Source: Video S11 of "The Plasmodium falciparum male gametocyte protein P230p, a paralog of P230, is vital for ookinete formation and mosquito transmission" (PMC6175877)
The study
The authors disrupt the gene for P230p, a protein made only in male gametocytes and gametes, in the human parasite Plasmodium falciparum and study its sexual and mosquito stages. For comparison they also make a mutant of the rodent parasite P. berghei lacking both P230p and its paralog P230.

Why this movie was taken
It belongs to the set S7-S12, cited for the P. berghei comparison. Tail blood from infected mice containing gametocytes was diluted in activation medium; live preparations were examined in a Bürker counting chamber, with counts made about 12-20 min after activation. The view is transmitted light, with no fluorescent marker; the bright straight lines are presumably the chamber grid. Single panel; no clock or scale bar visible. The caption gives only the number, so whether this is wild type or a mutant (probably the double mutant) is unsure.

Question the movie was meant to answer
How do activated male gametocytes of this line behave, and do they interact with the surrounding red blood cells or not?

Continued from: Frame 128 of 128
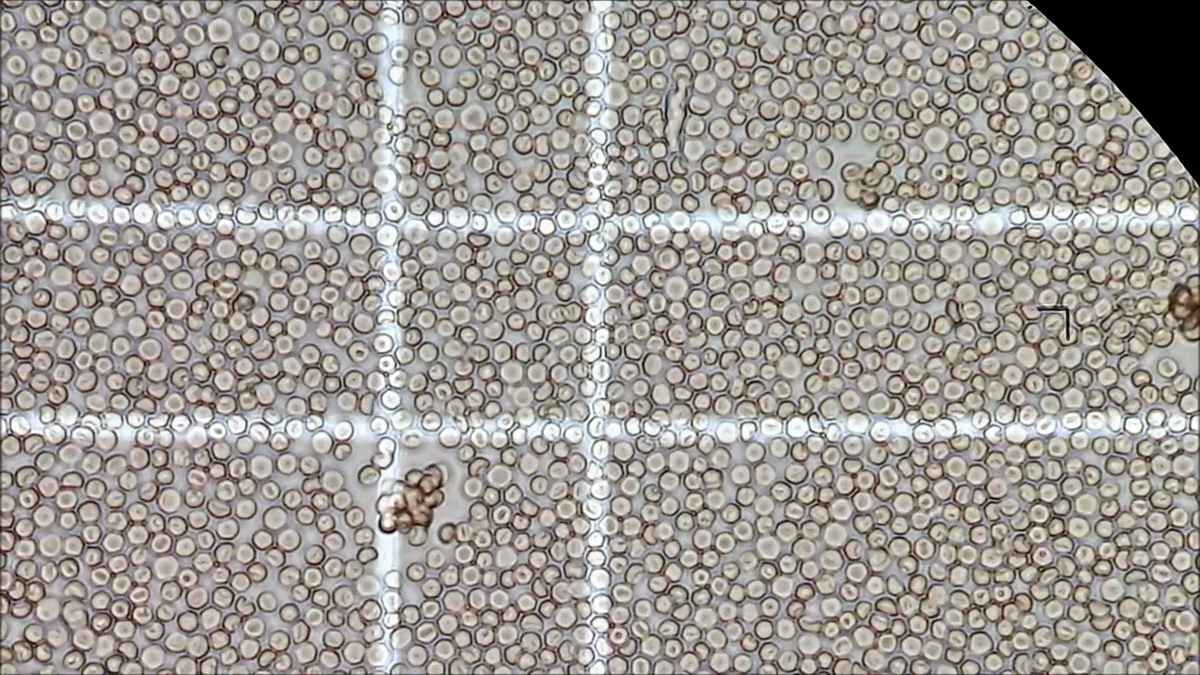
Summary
In the activation medium, *P. berghei* males are known to turn into fast-beating flagellated gametes. In wild type these stick to nearby red cells and hold them in clusters. The frames carry no clock, so times are given as frame numbers.

At frame 1, the red cells form a settled layer with three clusters beside cell-poor fluid: a large clump at the grid line, a rosette of about six cells, and a dense clump at the field edge. All persist to frame 128. Free cells keep their neighbours and move with the grid. The rosette moves from within throughout: in about nine of ten single-frame steps it changes more than at least 95% of comparable free patches. The large clump moves in bursts (clearest at frames 4-20, 36-49 and 49-52) and is later quieter. Two red cells at its rim move outward, each by roughly one cell width. One overlaps a clump member at frames 5-16, then separates by frame 30 and reaches the free layer by frame 75; the other edges away along the grid line from frame 1 onward, mostly by frame 64. The edge clump shows only weak signs of movement and is cut off by the frame. No cell was seen to be captured and kept, and no flagellum was resolved. Any gathering probably preceded the movie.

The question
The movie favours males that interact with red cells. Lasting clusters beside cell-poor gaps resemble exflagellation centres, and the rosette's continual movement, with the layer still around it, points to a force inside it, most likely an attached, beating male. Focus or drift does not explain this, because other overlapping cells in the field do not move with it; only the global contrast jumps (such as frames 60-61 and 90-91) need discounting. Clusters in four of the companion *P. berghei* movies (S7, S9, S10 and S12) also stand out from their still layers in this way. I saw no unattached male jostling the layer. This fits earlier work: *P. berghei* males lacking P230 form exflagellation centres about as often as wild type, unlike *P. falciparum*, and loss of P230p alone had no observable effect on fertilisation (PMC2851734). If this is the double mutant, the movie suggests that losing both proteins still leaves red cell binding intact, but the genotype is uncertain.

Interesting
1. The large clump loses contact with two rim cells and keeps no new one (frames 1-75), although one overlapped it for several frames. Stable capture may need a gamete to reach the cell, so that contact with already bound cells is not enough. Confidence: low to moderate, since passive resettling is possible. Test: film from activation onward, tracking joining and leaving, with beating-blocked and non-activated controls.

2. The rosette moves throughout, whereas the large clump moves in bursts and is quiet at the end (frames 124-128), yet both keep nearly all their cells. Clusters might outlast vigorous beating, making adhesion separable from motility; a bigger load might also damp the movement. Confidence: low to moderate. Test: high-speed imaging with a flagellar tubulin or male-specific label, then stopping the beat and checking whether clusters disperse.

3. Large, pale cells, probably reticulocytes, remain scattered among smaller ones (frames 1 and 86), so gametes may not prefer the cells that the asexual parasites favour. Confidence: low; cells within clumps could not be typed. Test: stain reticulocytes, compare their fraction inside and outside clusters, and remove surface sialic acid to probe the receptor.

